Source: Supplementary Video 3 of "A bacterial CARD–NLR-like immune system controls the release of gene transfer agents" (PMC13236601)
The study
The authors work on gene transfer agents (GTAs) in the bacterium Caulobacter crescentus. GTAs are phage-like particles, encoded in the bacterial chromosome, that package host DNA and carry it to other cells. The authors ask how GTA production is controlled and what it does to the producing cell.

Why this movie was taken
It is the third example time-lapse of the same reporter strain, used to follow single cells over time. The strain lacks rogA, the gene for the master repressor that keeps GTA genes off under laboratory conditions. It carries mNeonGreen (mNG) under the promoter of the core GTA gene cluster (PgtaT), inserted at the vanA locus, so mNG signal reports transcription from that promoter. Single panel: phase contrast (cells dark on grey) with mNG fluorescence; the overlay colour is not stated, presumably green. Cells from a 16 h culture sit on an agarose pad made with spent medium, at 30 °C. One image every 10 min; printed clock 0 to 180 min. Scale bar 2 µm.

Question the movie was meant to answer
Does the reporter signal change in individual cells over time, and does the shape or phase-contrast appearance of those cells change, and when?

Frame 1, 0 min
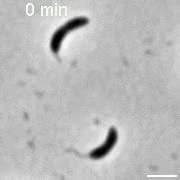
Two *Caulobacter crescentus* cells are intact and have no visible GTA promoter activity: neither shows mNG signal above background. Both are stalked cells, the form that replicates DNA and divides. Each carries the thin stalk, an extension of the cell envelope, at one pole; the upper cell's is short and the lower cell's is longer and wavy. Their curved bodies, roughly 3.5 and 2.7 µm long, reflect the crescentin filament known to lie along the inner curve. A slight narrowing near the middle of each may be an early division constriction, though one frame cannot show whether division is progressing. Uniformly dark, sharp-edged bodies indicate dense cytoplasm held inside a sound envelope.

Normally RogA keeps the GTA genes off. Without it, the core cluster can be transcribed, producing phage-like particles that package host DNA. These cells lack *rogA* yet look dark, so losing the repressor does not by itself mean constant strong expression; probably another input, perhaps linked to late-culture nutrient limitation, decides which cells switch on and when. Because mNG must be made, fold and mature, its signal will lag promoter firing. The test is whether either cell switches on, and whether its shape or density then changes, as it might if releasing particles requires lysis.

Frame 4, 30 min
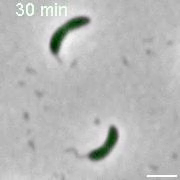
Both cells have switched on the core GTA promoter while still growing. PgtaT-driven mNG is faint at 10 min, a little stronger at 20 min and clear throughout both bodies by 30 min, with the largest step in the last ten minutes. This gradual rise fits new reporter accumulating faster than growth dilutes it. Since mNG must be translated and mature first, transcription probably began around or before the first frame, so the initially dark cells may already have been committed. The near-synchrony hints at a shared cue, perhaps starvation or the move to the pad, but two cells in a chosen field cannot establish that. Better oxygenation on the pad could also speed chromophore maturation.

The signal fills the cytoplasm, as expected for soluble protein, and is not detectable in the stalks. Each cell has lengthened by about 0.2 µm (5-8%), so switching on the promoter has not stopped elongation, even on spent medium. Both keep their curvature and sharp outlines, and the mid-cell narrowing has not clearly deepened. Promoter activation therefore precedes any visible envelope damage or lysis.

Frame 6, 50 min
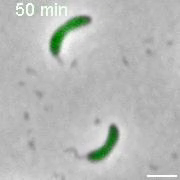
Both cells keep growing and keep accumulating the GTA reporter, and the upper cell is now pulling ahead. Their mNG signals rise at 40 min and again at 50 min, with the upper cell taking the larger last step. They started within minutes of each other, so the gap probably reflects different promoter output, perhaps from differing levels of an activator. Different maturation speed or dilution could contribute. Continued synthesis shows that both cells still have energy and working ribosomes. If the native cluster follows the reporter, they are probably also making particle proteins, which this movie cannot show.

mNG fills most of each body but is weaker at the tips, especially the upper cell's stalk-free pole. The thinner tips may simply hold less cytoplasm, though a protein-excluding polar zone is possible.

Each cell has lengthened by about another 0.2 µm since 30 min, to roughly 3.9 and 3.2 µm, which is 11% and 16% longer than at the start, without widening. Elongation at constant width is growth rather than swelling, yet neither shows a clearly deeper constriction. Both retain curvature and sharp edges, and mNG does not visibly leak, so strong expression is still compatible with an intact, pressurised envelope.

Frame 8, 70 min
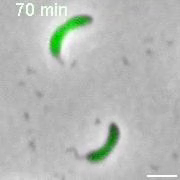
The upper cell is now expressing the GTA reporter far more strongly than its neighbour. Its mNG climbs steeply at 60 min and again at 70 min, while the lower cell gains little. mNG is normally stable, so the lower cell's near-plateau suggests that new synthesis has slowed to roughly match losses from growth or bleaching. The upper cell probably has sustained high promoter output, perhaps because more activator is present, so the same genotype gives unequal commitment to GTA expression.

In both cells mNG remains weakest at the poles, and at the lower cell's stalk-free tip it has even fallen since 50 min while the rest of that body held or gained. The tips stay phase-dark, so they are not emptied of material; dense contents that exclude mNG, such as storage granules, are one possibility, alongside their thinner volume.

Both cells are still elongating, to about 4.0 and 3.3 µm, though the lower cell adds less than before, so its growth and its reporter output slow together. Neither rounds up, divides or loses its curved outline. The faint glow hugging the upper cell is more likely optical blur than leakage, so strong expression still precedes any visible lysis.

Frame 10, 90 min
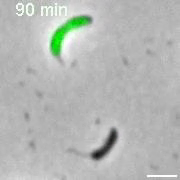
The lower cell has abruptly lost its soluble GTA reporter, probably because its envelope failed in two steps. By 80 min it has stopped growing and shrunk from about 3.3 to 3.0 µm, slightly narrower too, yet it still holds mNG and is at least as phase-dark as before. That fits loss of water and turgor while protein stays inside. By 90 min no signal remains and the body is about 2.6 µm, narrower and straighter. Dilution or ordinary turnover would be slower, and bleaching should also dim the neighbour. Escape of mNG best explains the loss, though quenching by acidification or rapid proteolysis remains possible. As the body shortens, it pulls its wavy stalk straighter.

The body is greyer with a weaker halo, but it stays phase-dark, so this is not complete emptying into a pale ghost; DNA, ribosomes or other dense material may remain. Released GTA particles cannot be seen here.

At 80 min its mNG was brighter, especially in the stalked half. The signal summed over the whole cell also rose, by roughly a quarter, so shrinkage alone did not concentrate it; the cell made or matured more reporter in its last minutes. The upper cell brightens further and stays intact, so the stronger expresser did not fail first.

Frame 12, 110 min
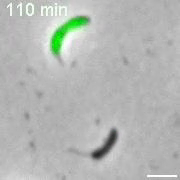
The upper cell still holds its GTA reporter but has begun to shrink, as its neighbour did just before losing mNG. Its body stays near 4.0 µm through 100 min and is about 3.7 µm by 110 min, mainly because its stalk-free end draws back by nearly 0.2 µm; the pad specks do not move, so drift is not the cause. The body is still as phase-dark as before, which fits early loss of water and turgor while the inner membrane retains soluble protein. Its total mNG has been flat since 90 min, including at mid-cell where the display is far from saturated, so net reporter synthesis and growth have both stopped before the envelope fails. Whether the promoter shut off or the cell ran out of energy cannot be told. Glow along the inner curve may be channel misalignment, so it is not evidence of leakage.

The lower cell regains no mNG, which makes a brief, reversible quenching less likely and fits lasting envelope failure. Its size and shape hold. Its body looks marginally greyer, but the change is small enough for focus drift to explain, so the contents left after the rapid loss of soluble protein are largely staying inside a wall that keeps its form.

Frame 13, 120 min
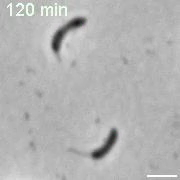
The upper cell has now lost its soluble GTA reporter too, most likely through the same abrupt envelope failure as its neighbour. Its mNG goes from very bright to undetectable within ten minutes, while its body draws in at both ends, from about 3.7 to 3.3 µm, and narrows by roughly a tenth of its width. Its body turns clearly greyer, most in the stalked half, and its phase halo weakens, indicating lost cell mass, which favours leakage over quenching alone. Freed mNG would disperse well within the interval, so the absence of a fluorescent cloud is expected. The retraction at 110 min therefore looks like the first step of the same failure, as at 80 min in the neighbour.

The body stays curved and fairly dark, so wall and dense contents largely remain. The thinner, greyer waist near mid-cell has been present since the first frame and now stands out; it may be a stalled division site, but whether the envelope broke there is unknown.

The lower cell is essentially unchanged. The stronger expresser failed about 30 min later, so reporter level alone does not set the timing. Both losses fit GTA-associated lysis, but particle release is not visible.

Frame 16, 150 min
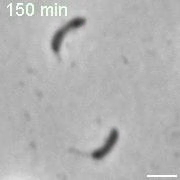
Both cells now behave like failed, inert bodies. The upper cell turns greyer from 120 to 140 min and then changes little. Background specks fade over the same frames, so focus drift explains much of this, but the upper body pales more than the lower one in the same images, which suggests that it does lose some further material in the first 20 min after its breach. It also draws in by another 0.1 µm or so. Both halves pale alike: the stalk-free half stays the darker one, with the compact dark region it already had at 120 min. That remnant could be condensed nucleoid or a storage granule held in place after the soluble protein left.

The lower cell pales slightly too, by an amount that focus alone could produce, so slow leakage from it is not established.

Neither cell regains mNG, regrows or divides, which argues further for permanent envelope failure. Their curved outlines and stalks persist, so the peptidoglycan wall probably remains largely connected: a local breach fits better than wholesale wall digestion, though its site is not visible.

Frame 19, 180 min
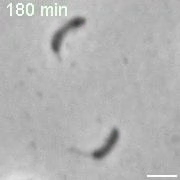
Both cells remain inert for the last 30 min. Neither regains mNG, regrows or divides, and lengths, curvature and stalks stay the same. Both bodies look slightly greyer by 180 min, but the background specks lose contrast at least as fast, so this is mostly focus and shows no clear further leakage. The upper cell's compact dark region in its stalk-free half persists, so that material is probably held in place or too large to escape.

With the lower cell dark for 90 min and the upper for 60 min, recoverable promoter shut-off or quenching is now unlikely. Across the movie, the reporter rises while the cells grow and look intact; each body then shrinks with its reporter still inside, loses all of it within the next ten minutes as it shrinks further, and leaves a wall-shaped remnant. In *C. crescentus*, GTA production is known to lyse the producing cells as cultures enter stationary phase, yet no holin or endolysin homologue was found among the genes switched on with it (PMC9632790), so the route through the envelope may be an unfamiliar one. Without a non-expressing neighbour in view, this movie shows sequence, not cause.

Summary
*Caulobacter crescentus* carries GTA genes that RogA normally represses. Both *rogA*-lacking stalked cells begin without visible PgtaT-mNG, so losing the repressor does not impose constant strong expression. Reporter appears faintly at 10 min and is clear by 30 min. Because mNG must mature, transcription probably began near or before the start. Both cells keep growing as they express: the upper lengthens from 3.5 to about 4.1 µm by 80 min and the lower from 2.7 to 3.3 µm by 70 min, without widening. The upper cell accumulates much more reporter.

Each cell then fails in two steps. It first shortens by 6-9% with mNG still inside and the body still dark (lower at 80 min, upper at 110 min). Ten minutes later all mNG is gone and the body is shorter, narrower and greyer (90 and 120 min), best explained by loss of turgor followed by escape of soluble protein. Neither recovers by 180 min. Their persistent outlines suggest a largely connected wall. Later paling is mostly focus drift, with perhaps some further loss from the upper cell. GTA production is known to lyse *C. crescentus* (PMC9632790), but particles, packaged DNA and lysis proteins are not visible here.

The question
Yes: the movie clearly shows both changes in both cells, though only partly what they mean. Reporter rises from undetectable (0 min) through 10-50 min, is brightest at 80 min in the lower cell and flat from about 90 min in the upper, then disappears between 80 and 90 min and between 110 and 120 min. Shortening comes one frame before each loss; further shrinkage, greying and a weaker phase halo accompany it. Two cells, with no non-expressing neighbour, cannot show that GTA expression causes the failure. The paper's companion movies help: three reporter cells that also lack *lypABC* switch on, grow and shrink in the same way, but stay phase-dark and lose mNG only over hours. The abrupt loss therefore probably needs *lypABC*, while switching on and the first shrinkage do not.

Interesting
First, both cells show weak mNG at phase-dark poles, clearest at the upper cell's stalk-free tip. Dense polar material, such as granules or a PopZ-like matrix, might exclude protein, but thin tips could explain it. Confidence is moderate for the pattern, low for the cause. Test: image constitutive mNG in non-producers, with granule dyes or labelled PopZ.

Second, each body shrinks while retaining mNG. The inner membrane may first leak ions and lose turgor, before a larger breach releases protein. Confidence is high for the shrinkage, because the *lypABC*-lacking cells shorten by about 11-12% and then keep that size and their reporter for hours; it is low for the ion leak. Test: image every few seconds with membrane-potential dye, propidium iodide and labelled membranes, in cells with and without *lypABC*.

Third, the brighter cell fails about 30 min later. A separate lysis timer, or longer accumulation before lysis, could explain this. The order is certain, but two cells make the generality very uncertain. Test: measure onset, expression rate and lysis time in hundreds of cells with a second reporter for lysis genes.

